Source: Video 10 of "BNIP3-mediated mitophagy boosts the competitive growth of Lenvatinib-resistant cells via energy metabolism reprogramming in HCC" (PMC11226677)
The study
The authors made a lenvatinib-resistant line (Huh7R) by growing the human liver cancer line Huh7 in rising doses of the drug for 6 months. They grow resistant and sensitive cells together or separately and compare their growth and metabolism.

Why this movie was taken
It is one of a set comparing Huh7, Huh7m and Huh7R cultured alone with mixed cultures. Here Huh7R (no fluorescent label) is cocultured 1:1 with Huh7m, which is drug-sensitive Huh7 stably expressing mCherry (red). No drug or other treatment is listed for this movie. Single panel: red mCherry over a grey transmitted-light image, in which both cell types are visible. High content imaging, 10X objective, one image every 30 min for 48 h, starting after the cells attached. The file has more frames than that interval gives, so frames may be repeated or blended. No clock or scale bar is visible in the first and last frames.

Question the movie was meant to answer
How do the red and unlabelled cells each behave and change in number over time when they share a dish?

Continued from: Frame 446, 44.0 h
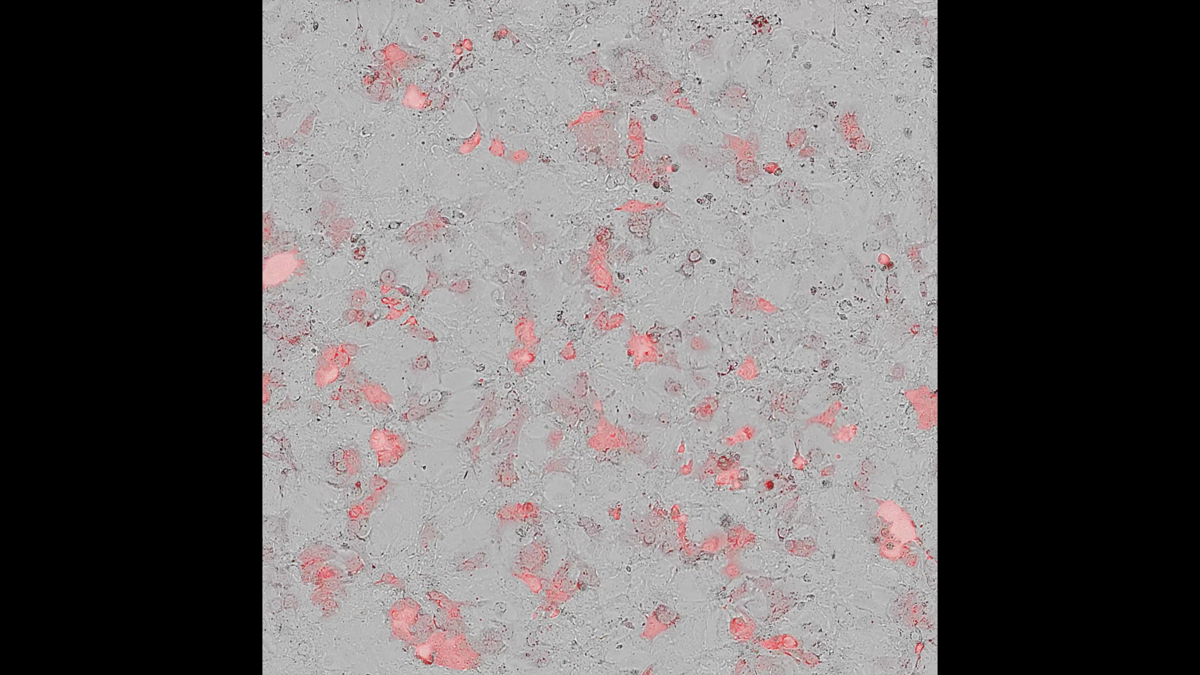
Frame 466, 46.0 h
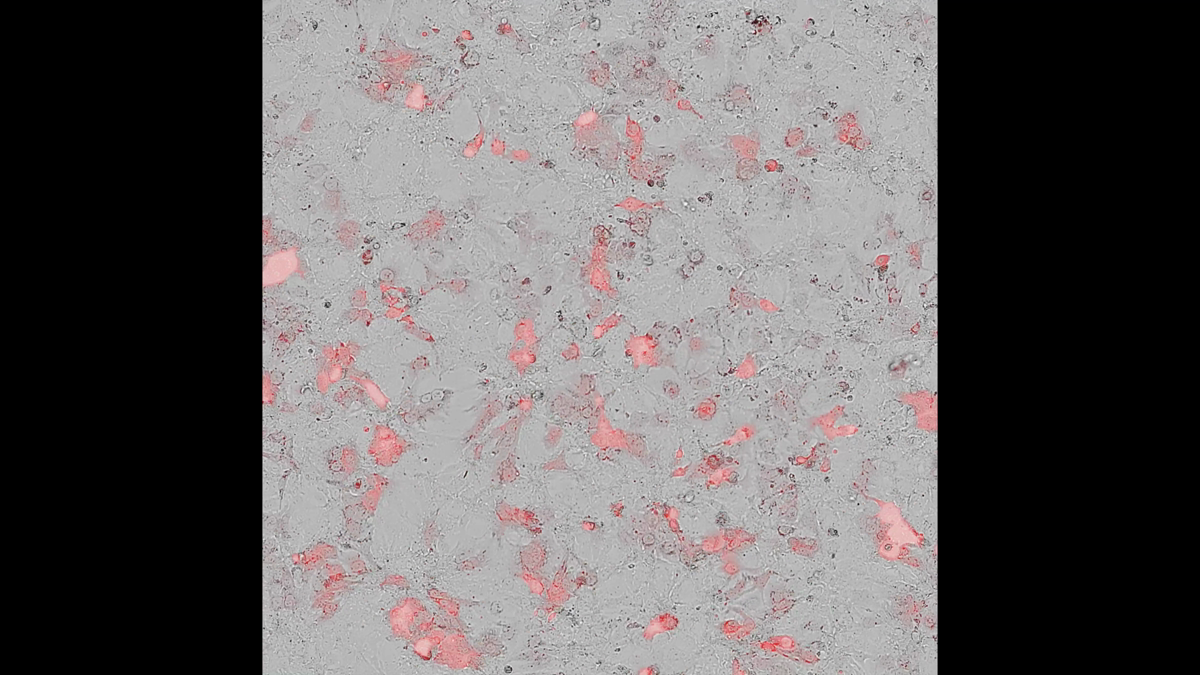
Attached Huh7m cells keep shifting between spread and contracted states, and no division is clear. In the upper centre, an angular cell capping a mottled patch draws into a smooth, bright oval by 45.7 h. At left, a lobed cell narrows into a rod in the same step. Actomyosin tension pulling in weakened adhesions would explain both, though the oval could be entering mitosis. A dim, granular cell in the lower centre becomes small and bright by 44.3 h and stays so for at least 1.7 h without cleaving, which favours stress or dying. The left-hand cell that had become smooth and bright is again mottled and scalloped by 44.7 h, so its contraction was reversible.

Loose bodies come and go. The dark sphere at lower right is gone by 44.3 h, and one beside the central spiky cell appears only at 45.3 h, so it is probably floating. The nearby teardrop-shaped cell gives way to irregular pieces by 45.7 h, suggesting death. Most large Huh7m patches persist within the continuous Huh7R sheet, whose cell number remains unreadable.

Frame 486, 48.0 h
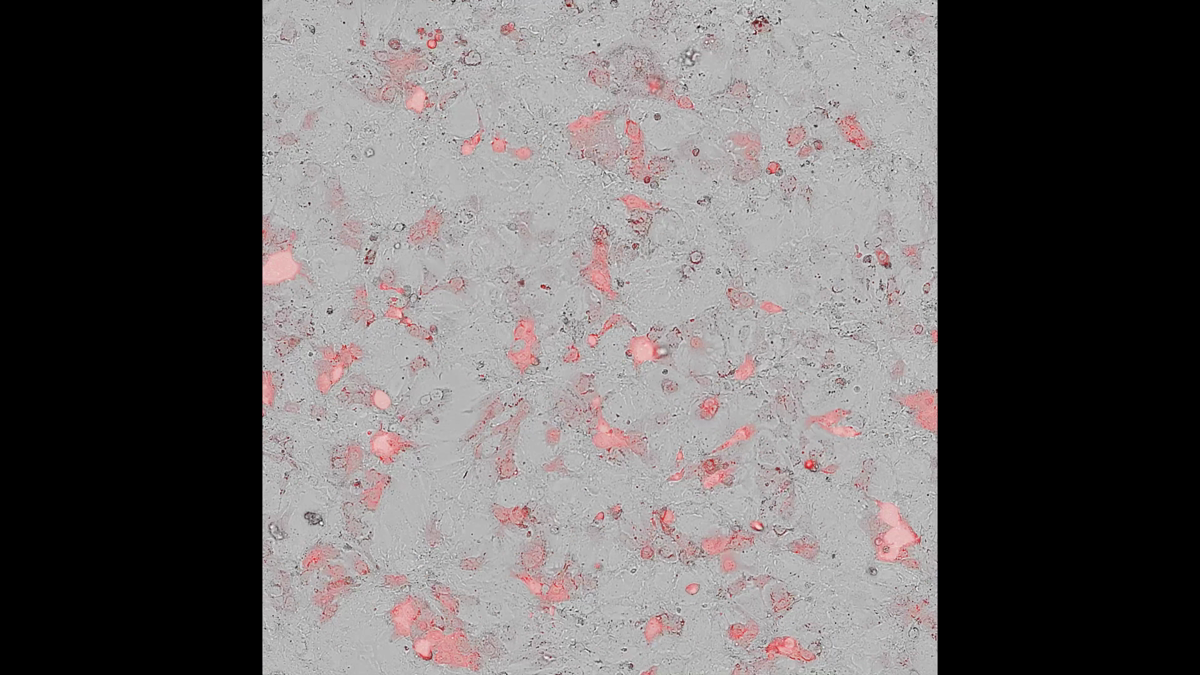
Several attached Huh7m cells contract at slightly different times while another re-spreads, and no division is clear. The left-hand rod pulls in its trailing end to form a smooth oval by 46.7 h and is still uncleaved at 48.0 h. Below it, the scalloped cell draws up into a bright, rounded body, leaving thin processes that are probably retraction fibres. The central spiky cell rounds similarly by 47.3 h. Late mitotic entry or actomyosin contraction would fit all three. The upper-centre oval instead flattens and dims by 47.3 h without clear daughters, weakening the mitotic option I raised. Pale and dark bodies that appear for only one or two time points are probably floating cells.

At 48 h, Huh7m persists as scattered patches within a broad Huh7R sheet. mCherry-covered area is within a few percent of its value at 23 h, so Huh7m divisions and losses have roughly cancelled since the jump. In the companion movie of Huh7m alone that area grows by about half over the same period, so Huh7m expansion stalls in this mixture. Hidden Huh7R borders still prevent a count of the other population, and nothing here reports whether Huh7R suppresses Huh7m through nutrients, secreted products or contact.

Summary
Huh7m and Huh7R share the substrate, medium and cell contacts, so each population's share reflects its divisions, spreading and losses. From 0 to about 12 h, both settled: Huh7R flattened into pale sheets while many Huh7m drew into cords and spiky clusters, shapes they also take when grown alone. Between about 9 and 20 h, several Huh7m rounded, cleaved and re-spread, in some cases within an hour, while others stayed round, detached or died. mCherry-covered area rose by about a quarter by 21.5 h. A giant Huh7m cell became multilobed near 13 h and then reattached. At 22.0 h the culture abruptly appeared nearly confluent; companion movies break at the same point, so recording of the plate was probably paused and hours are missing. From then to 48 h, the sheet, presumably mostly Huh7R, stayed continuous. Huh7m went on dividing, with at least five likely divisions, but rounded cells were shed or fragmented at a similar rate, so mCherry-covered area stayed flat. The movie shows no mechanism for this balance.

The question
Largely, for Huh7m. Their mCherry-covered area rose about 27% before the break, against about 40% in both Huh7m alone and Huh7m with ordinary Huh7. From 23 to 48 h it changed by only about 3% here, but grew by about 50% in Huh7m alone and 40% beside Huh7. A second Huh7R–Huh7m movie also failed to grow after the break (about −7%). Huh7m expansion therefore stalls beside Huh7R late on, through losses that offset continuing divisions. The roughly 30% drop at 22.0 h should not be counted: Huh7m alone fell as much at the same step, when imaging changed. Unlabelled cover grew from scattered islands to a nearly continuous sheet, consistent with Huh7R expansion, but spreading contributes, borders hide cell number and dim Huh7m may be misassigned. Area is not cell number, and each condition is a single field, so relative growth rates still need nuclear counts.

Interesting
1. *Stalled, not absent, Huh7m growth.* Huh7m beside Huh7R still rounded and cleaved after 22 h, some within about an hour, yet their covered area did not grow, while it did beside ordinary Huh7 in an even fuller dish. Crowding alone is therefore a poor explanation; faster loss or fewer entries into mitosis would fit. Moderate to high confidence in the stall; low in cause. Test: nuclear counts with cell-cycle (FUCCI) and caspase reporters, and direct contact against transwell coculture.

2. *Survival after multipolar cleavage.* The giant Huh7m cell lobed at about 13 h, flattened by 15.4 h, and a dim, granular patch remains there at 48 h. Failed cytokinesis could sustain polyploidy. Moderate confidence in lobing and reattachment; low in mechanism. Test: image labelled chromatin, centrosomes and membrane.

3. *Patches outlast isolated cells.* Multicellular Huh7m patches, such as the large one at lower left, persisted to 48 h, while separate mCherry-positive objects fell from about 130 to 105 at constant total area. Small or rounded cells were lost, or joined patches, as patches filled out. Contact with their own kind might protect Huh7m, or patches may simply adhere better. Low to moderate confidence. Test: track survival against neighbour identity and vary seeding pattern.

